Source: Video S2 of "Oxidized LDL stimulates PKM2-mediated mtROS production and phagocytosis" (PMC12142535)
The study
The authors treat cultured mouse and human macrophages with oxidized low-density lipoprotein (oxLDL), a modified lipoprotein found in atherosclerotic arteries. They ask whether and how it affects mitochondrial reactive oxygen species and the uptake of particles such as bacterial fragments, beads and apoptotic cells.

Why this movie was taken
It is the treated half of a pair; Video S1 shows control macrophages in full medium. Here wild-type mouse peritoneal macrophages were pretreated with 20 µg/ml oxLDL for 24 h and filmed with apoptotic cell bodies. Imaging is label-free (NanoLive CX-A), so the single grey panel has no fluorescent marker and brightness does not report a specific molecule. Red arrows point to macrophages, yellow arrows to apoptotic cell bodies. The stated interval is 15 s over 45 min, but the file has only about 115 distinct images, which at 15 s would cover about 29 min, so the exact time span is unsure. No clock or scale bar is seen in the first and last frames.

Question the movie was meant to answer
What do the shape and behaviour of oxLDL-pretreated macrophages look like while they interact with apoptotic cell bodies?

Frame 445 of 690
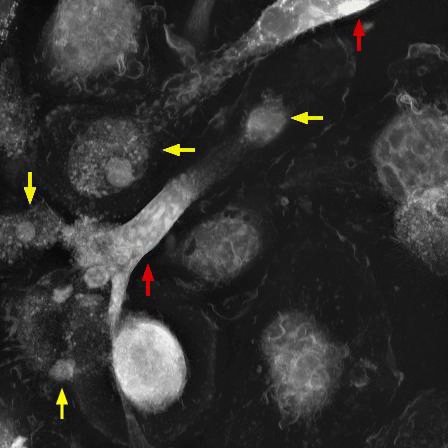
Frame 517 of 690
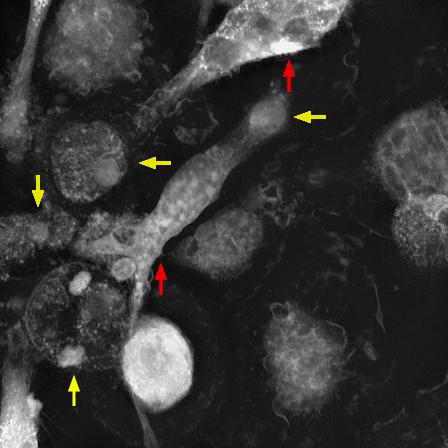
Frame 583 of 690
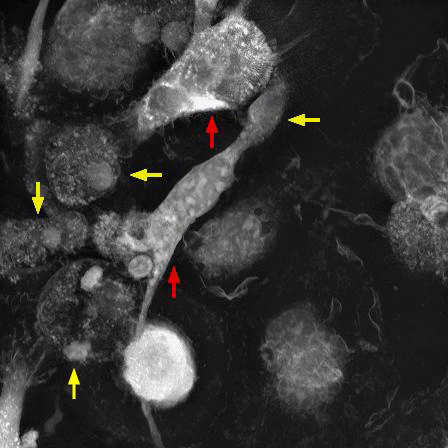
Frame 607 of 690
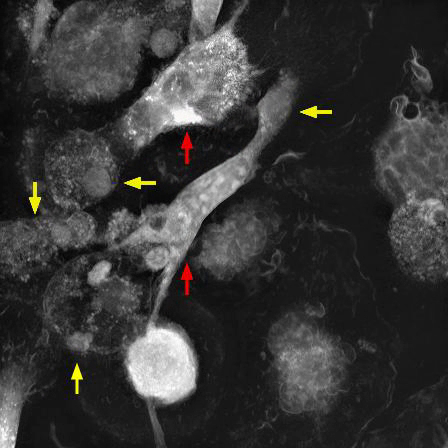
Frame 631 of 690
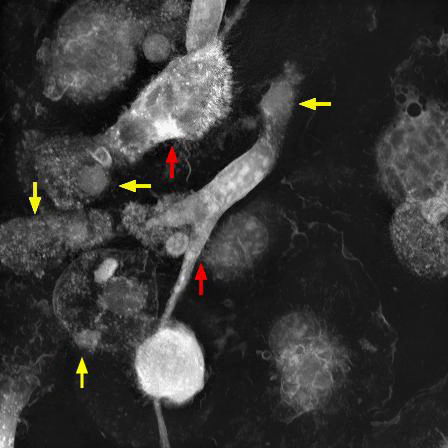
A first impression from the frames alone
The rear splits into a smooth moving column and a coarse granular lump that is left behind. Seen: from about frame 391-430 the rear flank turns coarse and ragged while the forward column stays smooth and dense. By 548-606 a granular globule with its own outline sits beside the smooth rear process, and by 665-685 it lies behind the cell as a granular field. Its texture resembles the marked apoptotic bodies more than the column. Inference: either the macrophage sheds a piece of its own cytoplasm, or a corpse held on or under the cell is peeled off as the cell leaves. The second would be release after binding, a different failure from never binding.

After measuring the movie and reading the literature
Grainy lump lags but is pulled along
In one macrophage, a grainy lump that separates from the cell's rear falls behind the leading part but is still being pulled along when the movie ends; it may be a dead cell stuck to the outside or the macrophage's own thin rear, and this movie cannot say which.

Two tests that matter cannot be run here: there is no label to say whether the lump is macrophage or corpse, and no z-stack to say which lies on top. A third, whether the lump moves with this cell in particular, was run and came out mixed. All of this rests on one event in one of two red-arrowed macrophages.

What is seen: the rear flank turns ragged from about frame 397. At 541-613 a grainy globule with its own outline sits beside a smooth tail. Between 613 and 661 the dense tail slides past it and ends more than 40 px ahead, leaving bare grain. Fine contrast of the lump (0.11-0.18) is nearer two marked corpses (0.11-0.19) than the column at 541-625 (0.05-0.09), though ranges touch and two later column windows, apparently at the cell edge, gave 0.12.

'Left behind' is half right. The lump is not stationary: it travels 103 px right and 21 px up between 397 and 685, while two cells at right move at most 12 px. But it lags. Over 541-685 it covers about 68% of the distance moved by the macrophage's vacuole, and the gap to the vacuole grows from 30 to 55 px. Its spacing from a ring-like body barely changes, but the ring may belong to the same corpse. The neighbouring marked corpse moves nearly as far, and shares the sideways step pattern as strongly as the lump does, so the whole cluster may be under pull. At the end the lump still touches the cell in projection; completed release is not seen, and what follows is unknown.

My inference, at about 55%, is a corpse already in contact that was uncovered as the tail retracted. The cell's own thin rear is a serious rival at 32%, since no boundary is visible before about 500.

The control movie does not repeat the towing. It shows two granular bodies in contact with macrophages; one is drawn nearer the nucleus, 49 to 23 px, the opposite of the lag here. Contact is thus not particular to oxLDL, and one field each supports no comparison.

The paper reports only distorted shape and longer filopodia, and the figures opened contain no image of this experiment. The nearest opened paper, PMC9789999, already separates binding from uptake. What would be new is only a bound corpse pulled at the rear of one cell. Two-colour labelling in z-stacks, with counts in several control and treated fields, would settle it.

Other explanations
1. The macrophage's own thin granular rear cytoplasm, seen as the dense part withdraws. For: seamless with the rear at 397-493, lagging as a trailing rear would. Against: rounded outline, corpse-like texture. 32%.
2. An independent corpse swept along with the cluster, with no bond to this cell. For: the neighbouring corpse moves +65,-10 and the oval body +33,-19. Against: contact in projection to the end. 8%.
3. Corpse or cytoplasm already released within the movie (first reader's versions). For: growing lag from the vacuole, tail tip over 40 px ahead. Against: still moving and touching in projection at 685-689. 4%. Release after the last frame cannot be judged.
4. Drift, splice or focus as the cause: about 1%. Cells at right stay within 12 px, and splices are absent; overlap in the projection remains a limit.

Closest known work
Nearest opened: PMC9789999 (passages). Wdfy3-null mouse macrophages bind apoptotic cells normally but take them up less and more slowly. Same: a bound corpse need not be swallowed promptly. Differs: genetic cause, no towing. Left as new if the corpse reading holds: one bound corpse pulled at the rear of one oxLDL-treated cell.
PMC4669715 (passages): an artificial tether raises binding and then ingestion. Differs: counts in fixed images, no migration.
PMC7262594 (passages): fly macrophages draw in debris with filopods. Differs: pulling ends in engulfment.
PMC3174955 (abstract opening only): Neisseria ride on the neutrophil rear. Differs: bacteria, pili.
Eight title/abstract searches found no match; that is a limited search.

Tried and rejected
Residue that stays put: rejected by tracking against fixed cells. Step correlation as proof of a bond: rejected, since the neighbour and a fixed cell also correlate in x. Fixed ring spacing as proof of a bond: dropped, since the ring may belong to the same corpse and spacing to the vacuole grows. Tracing before 397: tracker latched onto the flank and image edge. Lamella dot as a fixed mark: jumped, match 0.6-0.7. Control texture patch at frame 91 missed its target. Control debris track wandered and was not used. Control as a clear repeat of towing: withdrawn.

